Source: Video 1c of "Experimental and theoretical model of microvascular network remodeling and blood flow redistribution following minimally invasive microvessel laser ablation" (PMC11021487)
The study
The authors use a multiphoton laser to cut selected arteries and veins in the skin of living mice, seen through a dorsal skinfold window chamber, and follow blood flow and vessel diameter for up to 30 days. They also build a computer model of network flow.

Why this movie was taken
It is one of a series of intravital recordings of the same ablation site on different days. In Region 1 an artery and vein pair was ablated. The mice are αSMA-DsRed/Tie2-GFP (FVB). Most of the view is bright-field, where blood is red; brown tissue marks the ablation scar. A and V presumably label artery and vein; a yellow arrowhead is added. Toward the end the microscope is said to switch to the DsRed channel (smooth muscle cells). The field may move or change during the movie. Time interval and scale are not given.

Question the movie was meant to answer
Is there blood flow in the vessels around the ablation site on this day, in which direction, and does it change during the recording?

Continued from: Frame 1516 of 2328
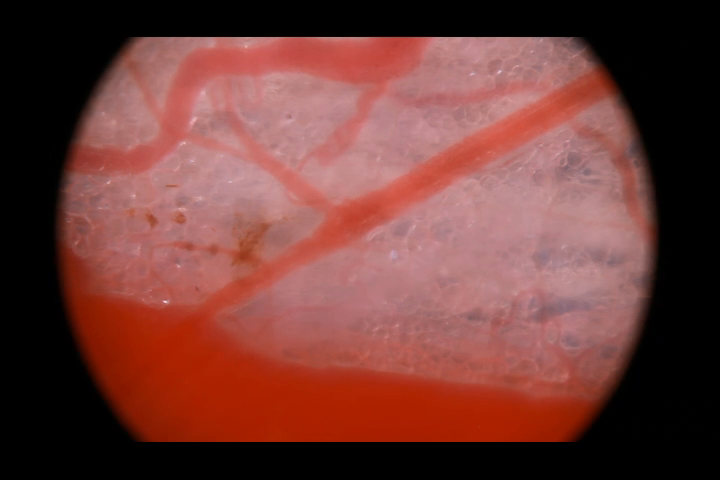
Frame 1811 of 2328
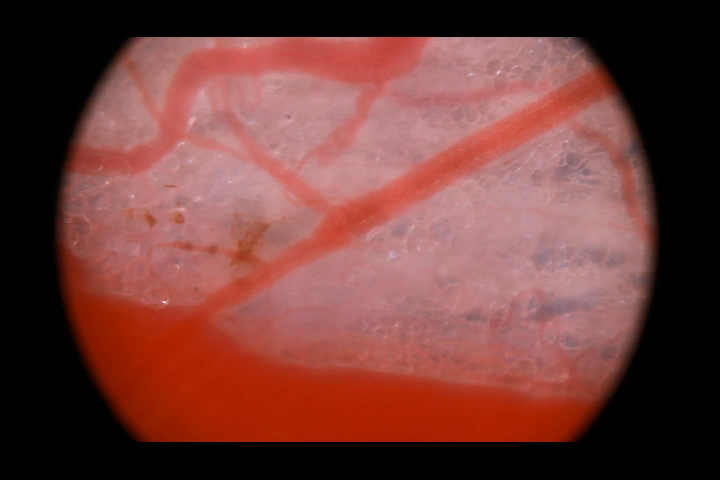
The restored supply now dominates at the junction. Blood in the neck runs toward the side branch at about five artery widths per hundred frames, rising to eight or nine, while the collateral stream in the distal segment dwindles from between three and four widths to about two. It still runs backward, from the fork end toward the junction. The pale boundary between the streams has been pushed farther out of the neck. Calibres do not change, so this is a shift in driving pressure and not a visible widening.

The tributary continues to drain slowly into the looping vein; its bands pass along within a fixed outline, and it looks more evenly filled at the end.

Fine vessels become easier to see. A hair-thin, probably capillary-sized line crosses the fat toward the small vessel beyond the artery, and the fine loop beside the scar is more complete, while its dark swellings stay fixed. Intermittent red-cell entry could explain both, but the finer texture of the artery at the same time makes a small focus shift at least as likely, and new growth is not needed.

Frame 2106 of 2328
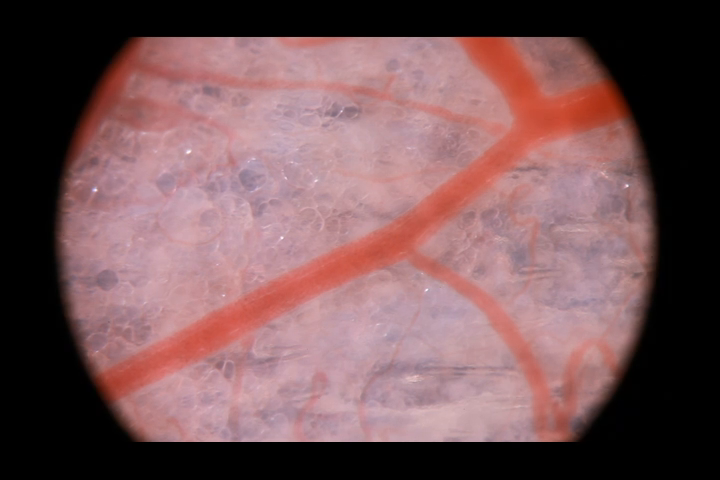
The distal artery comes to a near standstill. Just before the view moves, the collateral stream that had filled this segment backward has slowed almost to rest, while blood in the neck still runs quickly toward the side branch. As the view follows the artery outward and pauses, its red-cell texture barely moves. When the view holds again it creeps toward the fork by about a third of an artery width, then turns and creeps back toward the scar. Supply from the scar side and collateral pressure from the fork are nearly balanced along this stretch.

Between the fork and the next branch, blood still moves away from the fork. The stretch beyond that branch is nearly still, so most of this stream must leave through the branch. That makes the fork a collateral source.

The artery's calibre is nearly even from the fork to the side branch, so the narrowing is confined to the reconnected neck. The vein beside it is wide far from the scar and narrower in its tortuous detour, through which it drained into the large vein. Before the move, the fine vessel at the scar shows more fully, apparently crossing the artery, though focus may have revealed it.

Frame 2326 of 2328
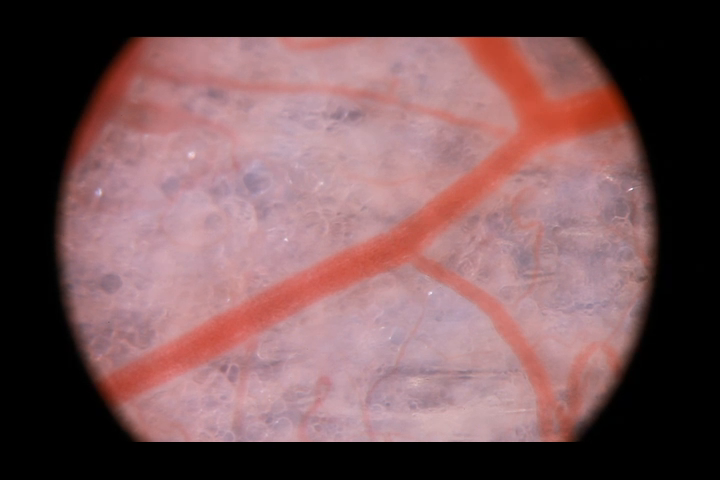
Flow in the distal artery reverses. Its red-cell texture creeps toward the scar for roughly half of this interval, pauses, then turns and creeps toward the fork until the recording ends. The return covers nearly a full artery width. Blood along the whole visible stretch moves together, faster at the centre than at the edges, while the fat on both sides stays put, so this is oscillating, nearly stagnant blood and not tissue motion or wall texture. The late movement is in the antegrade direction, from the scar outward, but is too slow and brief to call a lasting recovery.

Between the fork and the branch, blood keeps moving away from the fork throughout and faster toward the end, so the collateral inflow persists and probably drains into that branch. The swing therefore lies between two sources that both remain open.

The artery and its branches hold their calibre, so no visible vasomotion drives it. The fork and fat also shift sideways together by small amounts, which suggests breathing or animal movement. Blurring of distant fat reflects focus, and the coiled small vessel below the fork shows neither emptying nor refilling.

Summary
Blood reaches the skin through muscular arteries and leaves through thinner-walled veins. After ablation, tissue survival depends on reconnected or alternative routes. At frame 1 the artery runs filled and unbroken past the scar, narrowed to a neck there, and crosses a very large vein that receives a looping venous detour. Up to the fade after frame 393, blood leaves the artery through its side branch and the loop drains into the large vein. By frame 471, αSMA-DsRed shows muscular walls along the artery, including the neck. Wall spacing holds to frame 781.

A card at frame 786 marks three unseen minutes. From frame 876, two streams converge on the side branch: a slow one through the neck from the scar side, and a faster one running backward from the fork. The neck's stream nearly stops around frames 1141 to 1173, surges, then gains to about eight artery widths per hundred frames by frame 1811, while the backward stream fades. It is almost at rest by frame 1861. Near the fork, the distal artery's blood then creeps outward, back toward the scar, and outward again after about frame 2221. Calibres hold throughout.

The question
Yes, there is flow, and it changes. The side branch carries blood away from the artery and the venous loop drains into the large vein (frames 1 to 393). After the gap the reconnected neck flows antegrade, from the large-vein side past the scar to the side branch, while the distal segment flows retrograde, from the fork to the same junction (frames 877 to about 1830). The distal segment then stalls and swings to and fro by less than one artery width (frames 2013 to 2325), while inflow from the fork persists. The authors describe the reconnected segment as sluggish and oscillatory, affected by downstream collateral flow, and then retrograde. The slow, oscillating and retrograde flow is visible here. In the first clip the artery's direction could not be measured, so I cannot confirm whether it reversed across the three-minute gap. The frame interval is not given, so speeds are relative.

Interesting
First, the two streams trade off: when the neck stalls, the backward stream is fastest, and when the neck surges, the backward stream slows. A pale boundary at the junction shifts with them. This fits two nearly matched pressures sharing one outlet. Confidence in the motion is high; the source of the pressure change is unseen. Brief occlusion of the feeder or of the fork's collateral while tracking red cells would test it.

Second, the neck's walls are about 60% as far apart as in the distal segment, it is wider again where it crosses the vein, and it is muscle-lined on both sides. It looks thinner in the authors' day-20 recording and nearly as wide as the distal segment on day 30, so it is probably a repair still enlarging. Sustained tone could contribute; a topical vasodilator would separate the two.

Third, the large vein carries separate αSMA-rich strokes running across its margin (frames 471 to 781). They are probably patchy circumferential muscle. Optical sections with Tie2-GFP would show whether they lie on its endothelium-lined wall.

